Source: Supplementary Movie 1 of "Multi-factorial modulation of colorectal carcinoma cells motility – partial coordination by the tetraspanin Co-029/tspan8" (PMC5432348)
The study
The authors film single cells of the human colon carcinoma line Isreco1 moving in 2D on collagen I, track them by hand, and test how membrane receptors, the tetraspanin Co-029/tspan8 and mycoplasma status relate to their motility.

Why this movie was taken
It compares the same cell line in two conditions, side by side, on collagen I. Left panel: Isreco1 cells infected by mycoplasma. Right panel: Isreco1 cells treated with the antibiotic BM-Cyclin and checked for absence of mycoplasma. It is phase contrast, with no fluorescent marker; mycoplasmas are not labelled. By the methods, images were taken every 15 min for 24 h at x200 magnification; the printed clock runs from 0 to about 24 h (last reading 1 day and 36 s). No scale bar. Unsure: a second movie has the same layout, with mycoplasma-free cells with (left) or without (right) PGN, a TLR2 ligand; no label in the frames tells them apart.

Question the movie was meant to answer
Do the shape, movement and grouping of cells on collagen I differ between the two panels, and if so how?

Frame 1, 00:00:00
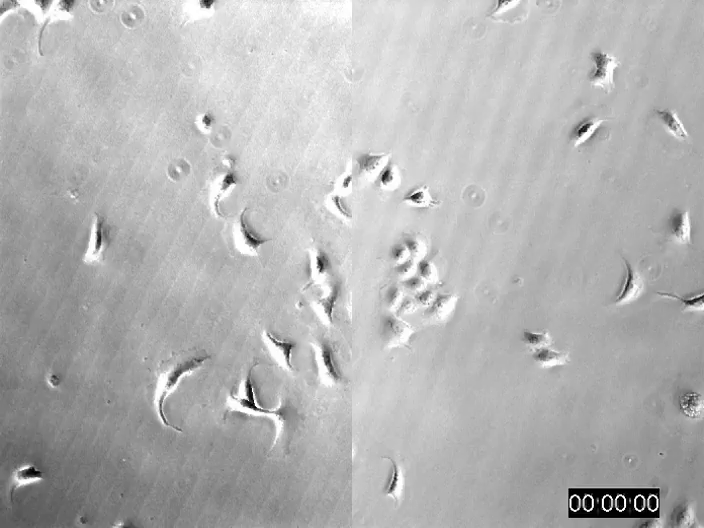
Isreco1 colon carcinoma cells are crawling, or poised to crawl, on a flat collagen I layer. Such cells generally grip collagen through integrins, notably α2β1, push out an actin-driven lamellipodium in front, and use myosin contraction to pull the rear free; cadherin junctions can instead hold them together as epithelial islands. The left population should carry mycoplasma, wall-less bacteria that attach to host membranes and whose lipoproteins can activate TLR2; the right should have been cured by BM-Cyclin. The panels carry no labels, so I rely on file order for this. The test is whether infection shifts the balance between solitary crawling and cohesion.

At time zero the infected cells are mostly separate and already polarised: several are crescents or have long, thin, curved extensions, which are probably trailing tails still adhering to collagen, and a few cells touch or overlap. The cured cells include a compact island of about ten, a pair and scattered, generally shorter single cells, though a few of these are crescents too, so polarity is not exclusive to infection. One rounded, granular cell at the far edge may be dying or poorly attached. Seeding or earlier division could also explain the island, and a still frame cannot establish speed or direction.

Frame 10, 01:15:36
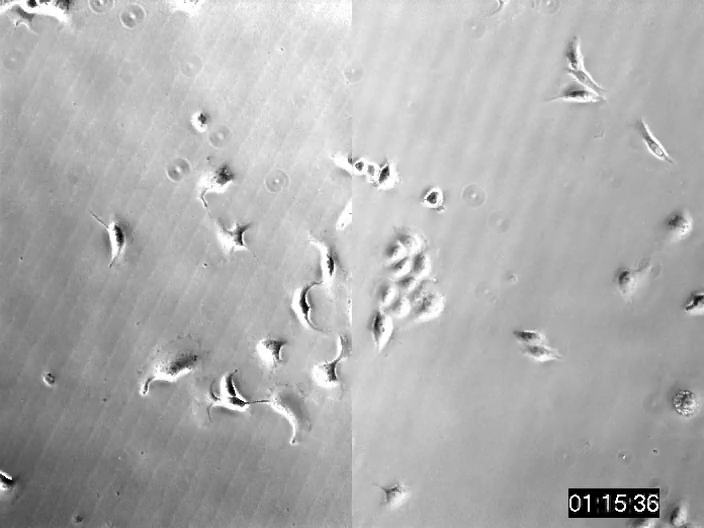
Infected cells crawl by spreading at one side and reeling in their attached ends. The large crescent has drawn its long tail back toward a broader body, supporting the trailing-tail reading. In the crowded group, one cell has parted from its neighbour and bowed into a crescent, shifting convex side first with its horns behind. A lower neighbour has moved off but stays joined to its companion by a thin strand, probably a retraction fibre or lingering junction. Actomyosin contraction against slowly releasing integrin adhesions would explain these shapes.

Cured cells also move and change shape: two solitary crescents have become compact or multipolar, while elongated cells near the top have come into contact. The island remains cohesive, although one border cell has become a spindle. At the panel edge, a cell rounds up within about 15 minutes and later appears as two small bodies, probably mitosis, a second way to build groups. The granular cell barely moves. Motility is therefore not exclusive to infection.

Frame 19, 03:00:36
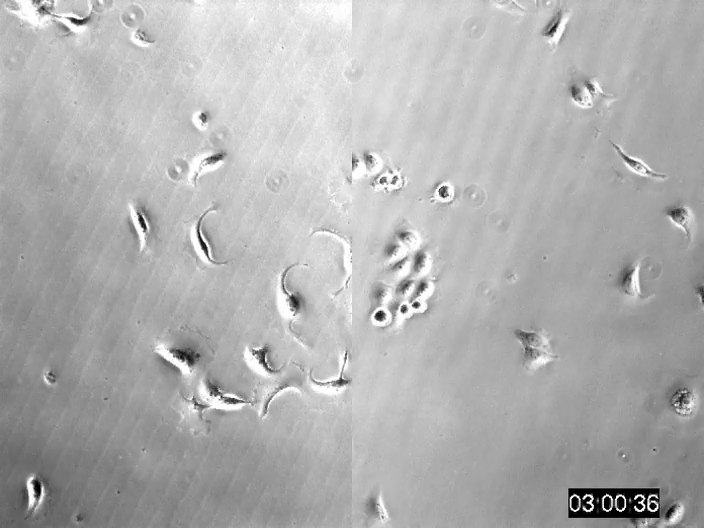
Infected cells repeatedly rebuild themselves into crescents, with the broad front advancing and the two ends probably released last from collagen. A star-shaped cell first loses its extra arms, then within an hour bows out, drawing fine horns as it shifts convex side first: competing protrusions give way to one dominant front. A neighbouring crescent stretches, then gathers into a compact body while a thin lower strand lingers, consistent with delayed tail release. The threaded cell moves back toward its companion as a crescent and the thread disappears, so separation was not a one-way escape.

In the cured population, division is now adding to groups. One island border cell rounds up and becomes two bodies that stay attached, and a cell near the panel edge does the same. The island's spindle-shaped border cell has also rounded, probably entering mitosis. Yet cohesion is not fixed: one of the contacting cells near the top detaches and moves off, while the lower pair remains joined. Another cured cell becomes a crescent, so that shape is shared, though more frequent among infected cells here.

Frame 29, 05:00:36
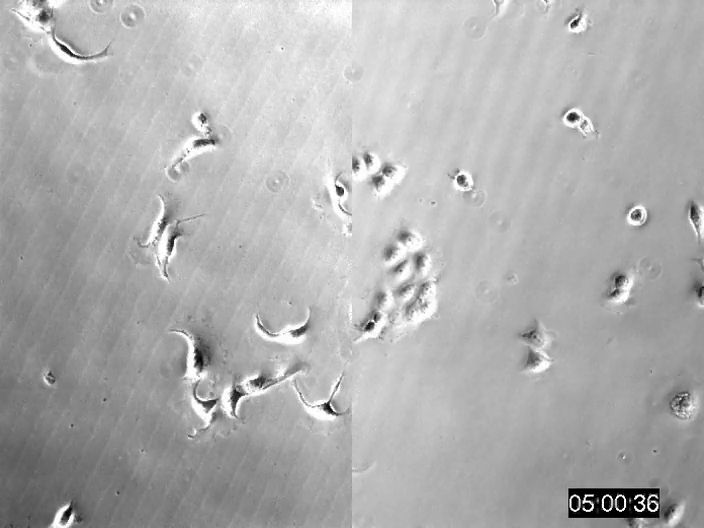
Infected cells are still steering by shifting their advancing front and releasing their two ends unequally. One crescent swings from facing sideways to facing downward over two hours: its long upper tail thins and shortens, a second horn forms opposite, and it ends as a near-symmetrical U moving away from both horns. This probably reflects a reoriented actin front with slowly yielding collagen adhesions at each end. Crawling also creates contacts: two solitary cells converge and lie side by side, while cells in the crowded group become linked end to end. They largely keep their crescent or stretched shapes, so contact has not yet produced a compact island.

Cured cells mostly gain neighbours by dividing. The rounded border cell of the island splits and its progeny respread while attached, supporting mitosis. The former solitary crescent rounds, divides within about an hour and leaves a touching pair; earlier daughters flatten against their neighbours, probably building junctions. A spindle cell has just rounded, perhaps for the same reason. Mitotic rounding therefore explains part of the compact, slow appearance here.

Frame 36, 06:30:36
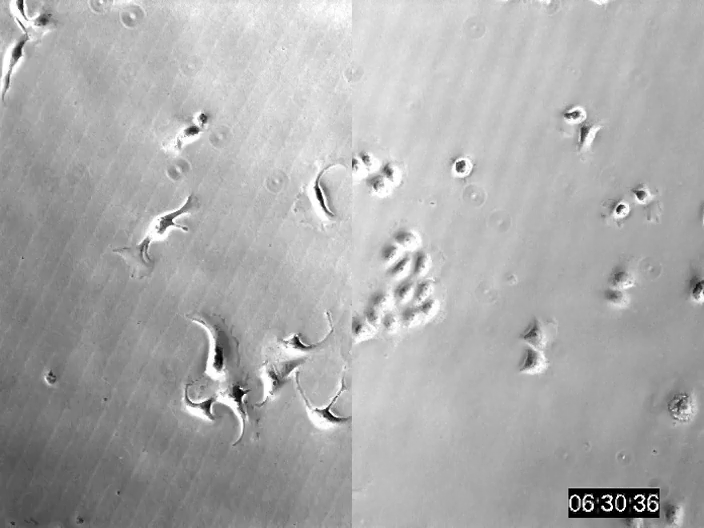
Infected cells are letting go of collagen one end at a time, and this steers them. The U-shaped crescent loses its symmetry: one horn straightens into a thin trailing tail within half an hour and is largely withdrawn by an hour, while the opposite horn persists. Its body gathers toward the remaining anchor, probably by myosin pulling against uneven integrin adhesions. The end-to-end chain breaks late as its elongated cell parts from the crowd, so those contacts are weak or short-lived. The side-by-side pair stays together, though, spreading a broad, thin fan, probably a lamellipodium, as a fine thread behind is withdrawn.

In the cured population, the rounded spindle cell divides, confirming mitosis. Its daughters put out thin lamellae and draw apart within an hour, which qualifies my earlier note: division supplies neighbours, but adhesion must keep them. The island does keep its cells, its border flattening into a close-packed sheet. A solitary cured cell, already spherical by about 02:30, draws into a point and re-rounds by 06:00 without dividing, and another crawls out of view.

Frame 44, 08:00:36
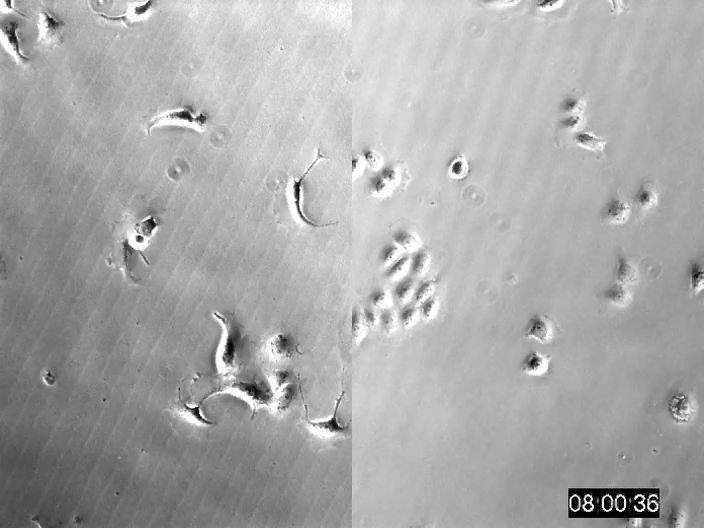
Infected cells are now collapsing some long anchors while keeping others. In the crowd, one crescent's horn thins to a beaded thread within about an hour and then disappears as the body gathers into a compact, spread shape. This is probably a retraction fibre shed or reeled in as its collagen adhesions yield. The spindle below it also compacts, and a neighbouring crescent withdraws its lower tail while moving into contact with it, so infected cells can form compact clusters, at least briefly. The crescent near the panel boundary still glides convex side first, its two horns lengthening behind it, because the front outruns tail release. In the side-by-side pair, competing arms withdraw and one body rounds up around a dark, round inclusion, perhaps a vacuole or an overlapping cell.

The cured island holds its packing. A rounded cell near the top becomes two bodies, probably by division, but the lower pair loses contact. The solitary rounded cell has still not divided, making simple mitotic rounding less certain; weak spreading or delayed mitosis remains possible.

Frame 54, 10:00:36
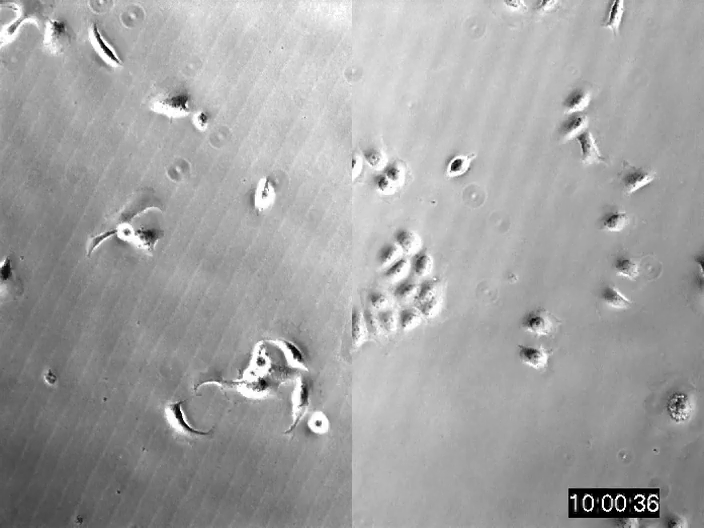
Infected cells are now giving up their anchors to round, so rounding is not a feature of cured cells alone. In the crowd, the spindle withdraws its long tail and becomes a sphere within about half an hour, then turns two-lobed, probably mitosis with daughters still touching. A lower two-horned crescent, beside the crowd, gathers in and rounds by 09:45, perhaps also entering mitosis. The long-tailed crescent near the panel boundary shortens its lower horn first and its upper one last, ending compact. Motility nevertheless resumes readily: a compact cell in the crowd bows into a crescent, while another low crescent parts from the arm beside it. The side-by-side pair regrows long arms around its persistent round inclusion.

The cured solitary rounded cell draws out into a pointed spindle without dividing, which favours weak spreading over mitosis. The island holds its packing and extends a thin border lamella, but two nearby pairs draw further apart, so cohesion is local.

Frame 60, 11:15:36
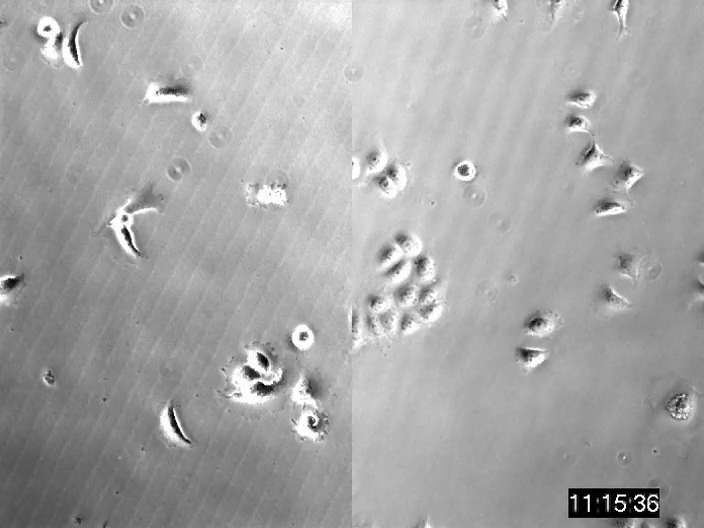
Infected cells are now dividing too. The long-tailed crescent near the panel boundary, compact at 10:00, is a sphere by 10:15, stays round for 30 to 45 minutes, turns two-lobed at 11:00 and within 15 minutes spreads a ragged fringe, supporting mitosis; blebbing death is less likely but not yet excluded. In the crowd, the two-lobed sphere opens into two fringed bodies that stay against the cell below, so division can build compact infected clusters as well. The fringe is probably renewed actin protrusion on collagen. The lower crescent that had already rounded also re-spreads this way, without a clear split. Meanwhile the crowd's upper crescent withdraws its horn, shortens to a spindle and rounds within about 30 minutes. The side-by-side pair pulls in its long arm, and one cell becomes a crescent again.

The cured solitary cell re-rounds and remains undivided for about 45 minutes, still fitting unstable spreading, though mitosis remains possible. The island holds its packing while nearby single cells shift, some drawing closer together.

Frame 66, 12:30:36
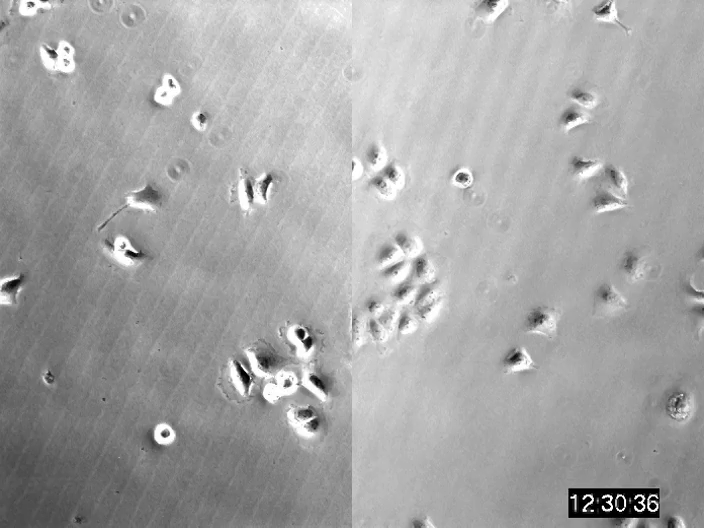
The infected population is passing through a burst of division, and migration pauses while cells round. A spindle, the crowd's lower crescent and the upper crescent each give up their polarity, become spheres and then turn two-lobed within about 30 to 45 minutes of rounding, probably as mitotic cortical tension replaces collagen adhesion. The solitary lower crescent becomes a sphere within 15 minutes, perhaps entering mitosis too. The fringed cell near the panel boundary resolves into two elongated daughters, ruling out blebbing death, and the crowd's upper sphere splits and re-spreads. The lower fringed cell, which I described as unsplit, now shows two bodies, so it probably divided as well. Shared cell-cycle timing since plating could explain the clustering; infection need not.

The side-by-side pair separates: one cell keeps a fan and a long, straight trailing tail, while the round inclusion stays with its compacting companion.

The cured island keeps its packing. Nearby, two single cells crawl into contact, and the solitary sphere briefly forms a point before re-rounding, again favouring unstable spreading.

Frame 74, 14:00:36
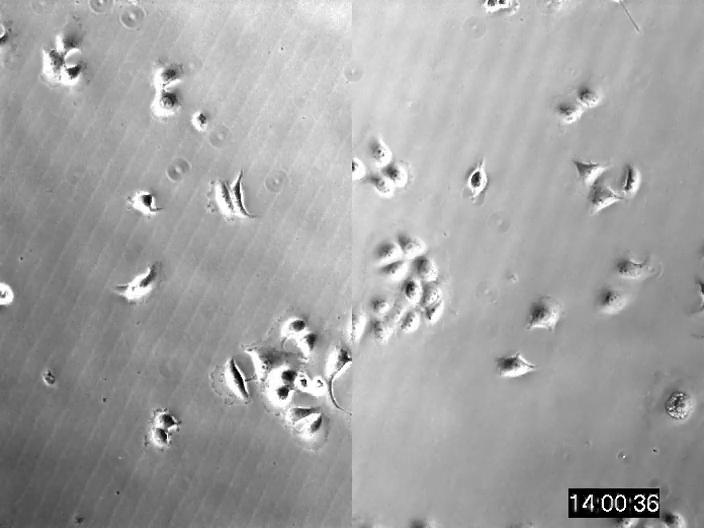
The infected cells are completing mitosis and gripping collagen again, and most daughters respread against each other. The solitary sphere turns two-lobed within 30 minutes, puts out a ragged fringe 15 minutes later and ends as two touching bodies, confirming the division I had suspected. The crowd's central pair flattens only after about an hour, while the spindle beside it rounds, stays spherical for roughly 45 minutes and then becomes two small bodies. Division is thus packing this crowd, so compactness alone cannot distinguish the panels.

Crawling resumes early: the earlier daughters near the panel boundary shift together, one drawing into a long-horned crescent against its fringed sister. The separated cell reels in its straight tail within 45 minutes and compacts. Its companion stretches into a wide crescent, moves off and shortens; its inclusion is no longer distinct, leaving its identity open.

The cured solitary sphere becomes a two-pointed spindle, still undivided. The island holds, while one trio member bows into a crescent without leaving its neighbours.

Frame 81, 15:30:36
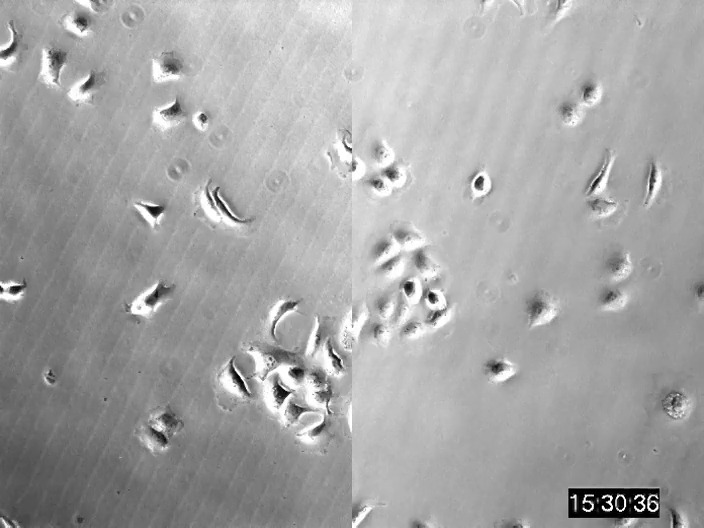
Infected daughter cells are now dispersing instead of settling into an island. In the crowd's upper pair, each sister bows outward into a crescent, a cell-free gap widens between their concave sides, and their last visible link breaks by the end. Probably each builds its actin front away from the shared contact, while the horns, last held by collagen and residual junctions, yield late. A similar gap opens between the crowd's lowest pair, and the upper pair and upper-corner cluster also come apart. Mitotic packing here is therefore often temporary, though some contacts last: the sisters near the panel boundary shift side by side, and the lower daughters flatten together. The crowd's two small bodies respread within about 45 minutes, while the lone crescent draws in its long curved tail.

The cured island still holds, but two members round late, perhaps entering mitosis. Cured contacts can fail too: one trio member becomes a spindle and leaves. The solitary cell re-rounds, undivided.

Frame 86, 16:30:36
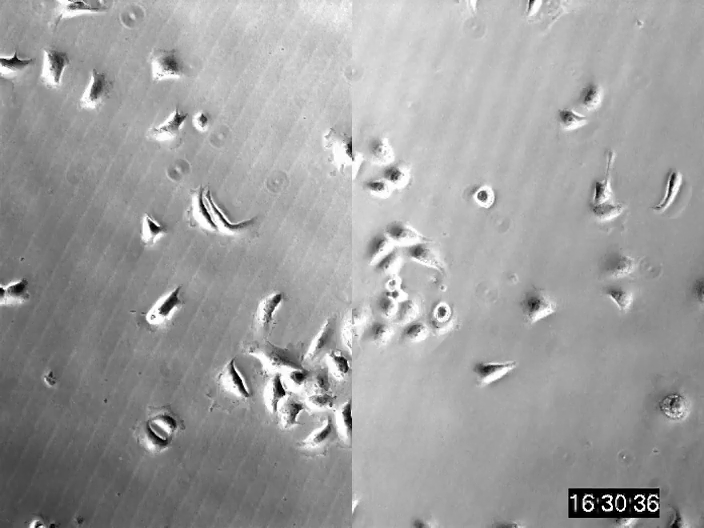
The cured island is loosening for the first time as mitosis and crawling pull on its contacts. One rounded member becomes two bodies by about 16:15, confirming division. The other stays spherical for the hour and is probably still in mitosis. As they round, a neighbour stretches into a pointed crescent with a long, thin tail, and a cell-free gap opens between the island's upper and lower members. Rounding probably vacates space while tension pulls nearby junctions apart, so the packing I called stable is only relatively so.

Other cured cells polarise too: one spindle's body moves toward its neighbour trailing a long thread, another becomes a crescent gliding outward behind a broad lamella, and one of the upper pair bows away from its partner. The solitary sphere remains undivided.

Infected sisters keep separating. The lower daughters, which I described as flattening together, now bow apart around a lens-shaped gap, still touching at their tips. The crowd's upper crescent lengthens, then shortens its body, leaving a thin horn toward the crowd.

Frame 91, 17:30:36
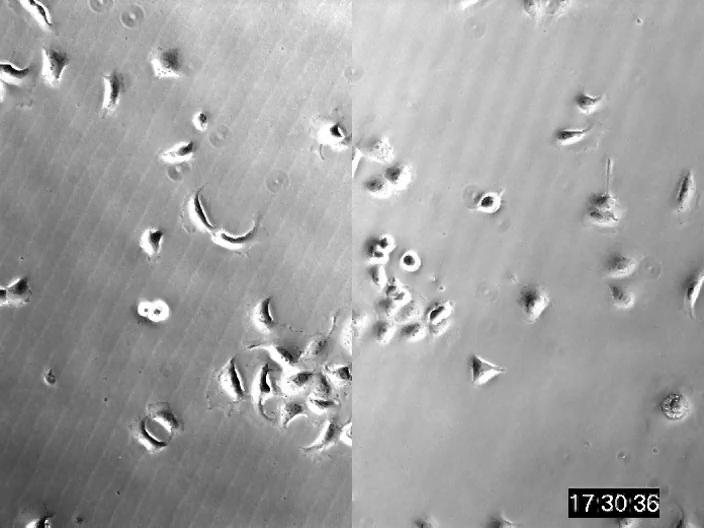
Mitosis is now working through the cured island's upper end, so its loosening continues as crawling cells become spheres. One upper member rounds by 17:00 and becomes two bodies by 17:30. The pointed crescent, which I read as a neighbour stretched by rounding cells, withdraws its own tail and rounds by 17:15; its stretching may instead have been crawling before mitosis. The lower border sphere divides and begins to flatten in place, so daughters still replenish the group. Elsewhere, the upper cured pair separates fully, while the threaded spindle draws against its neighbour. The solitary cell regrows small points, still undivided.

Infected sisters keep sliding apart. The nested crescents shift until they touch only end to end, as the lower one advances convex side first; the lower daughters' lens-shaped gap widens, tips still joined. The crowd's upper crescent leaves a beaded thread, probably a retraction fibre anchored to collagen. One infected spindle, whose small round inclusion is distinct again at one end, rounds after 17:00 and is two-lobed by 17:30. The smaller lobe takes the inclusion's place, so the larger one is probably the cell itself, rounded for mitosis but not yet split.

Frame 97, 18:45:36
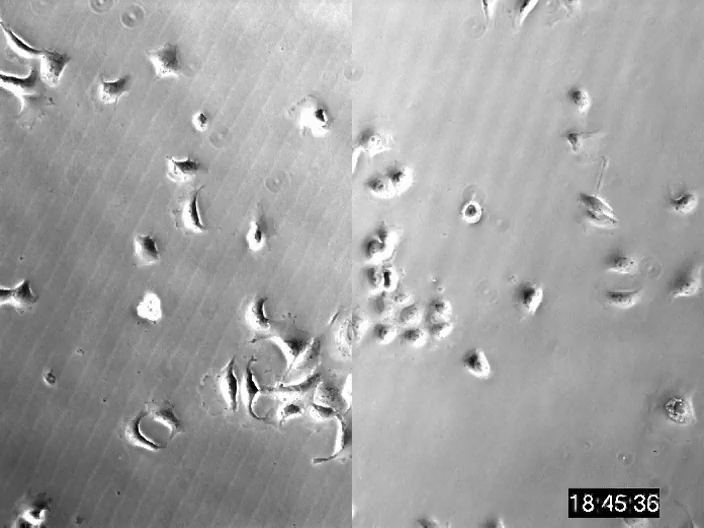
Infected sisters complete their separation while cured daughters rejoin their island. The lower of the end-to-end infected crescents withdraws its free horn first, hangs by a fine thread to its sister until about 18:15, then compacts as the thread is lost. Probably myosin reels in the weaker collagen anchor before the last cell–cell link yields. The crowd opens into an arc-and-strand mesh, with one crescent bowing outward while still tethered to the cells inside. Contact also forms: corner cells stretch until they join into a chain.

The two-lobed infected cell gains a third lobe by 18:15, within about an hour of rounding, and has not respread by 18:45. An ordinary two-way division of the larger lobe, with the old inclusion as the third body, explains this most simply; a multipolar mitosis or blebbing death remain possible.

In the cured island, the sphere draws back against its neighbours and becomes two bodies from about 18:15, supporting mitosis. Daughters above and at the lower border flatten in place, partly restoring the packing. The lower cured pair stays apart, one cell now a crescent, and the solitary cell re-rounds, undivided.

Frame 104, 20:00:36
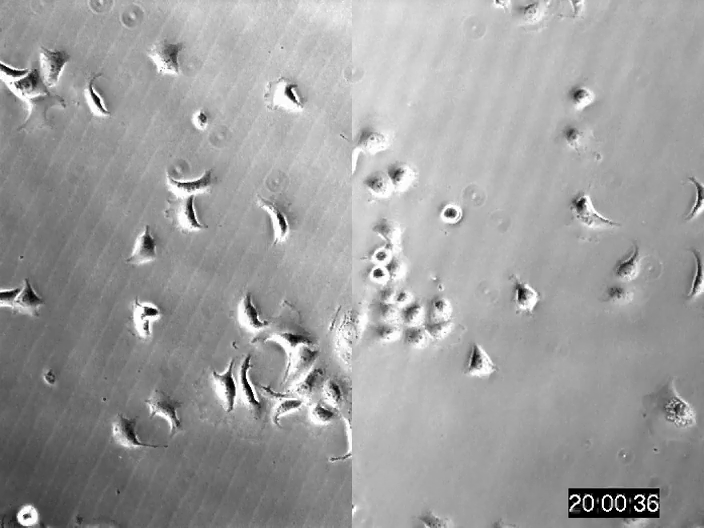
Infected cells keep breaking their last tethers and reusing the freed mobility. The lower sisters finally part: the lower one gathers up and trails a long horn across the former gap, completing a separation that began as that gap. In the crowd, the tethered crescent loses its strand by 19:30 and becomes a free spindle beside its neighbour. The compact former sister stretches into a crescent again within 45 minutes, while another cell bows convex side first into the cell below, so crawling makes contacts as well as ending them. The multilobed cell begins respreading as at least two bodies, favouring division over blebbing death.

Cured cells crawl too. The threaded spindle loses its thread by 19:30, two cells at the far edge become crescents, and the lower pair regains contact. The granular cell that stayed round from the start now flattens, pushing out a broad lamella, so it was poorly spread but alive. In the island, two upper members that lie beside the recent daughters, and had not themselves divided, become small spheres by 19:45 and are probably entering mitosis. The solitary sphere shifts while round, supporting weak attachment.

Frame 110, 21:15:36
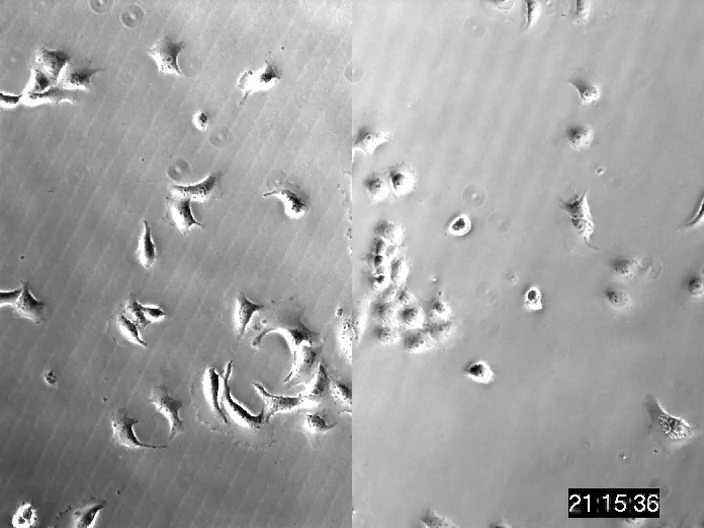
The cured island is growing by near-synchronous division. Each of its two small spheres resolves into a pair, leaving a column of four touching bodies by 20:45 that flattens in place, confirming two mitoses. Another cured cell rounds by 20:30 and stays undivided, developing a small point by 21:15, so mitosis is still only possible. The granular cell is now fully spread and drawn out behind a broad lamella, which shows that a long-rounded cured cell can still grip collagen. A far-edge crescent compacts, and a cell in the lower pair flattens beside its partner.

Infected cells keep gaining and changing contacts by crawling. The free crescent near the corner curls, then joins that cluster by 20:45. In the crowd, one of two parallel crescents swings its lower end inward until it meets a spindle, partly enclosing a cell-free space, while a thin lamella spreads along the outer side; actin probably drives this convex front while the horns hold. The lone crescent withdraws its lower end, leaving its upper horn as a tail. The multilobed cell spreads into apparently three linked bodies: either two daughters plus the old inclusion, which would then have been a living cell, or a three-way division.

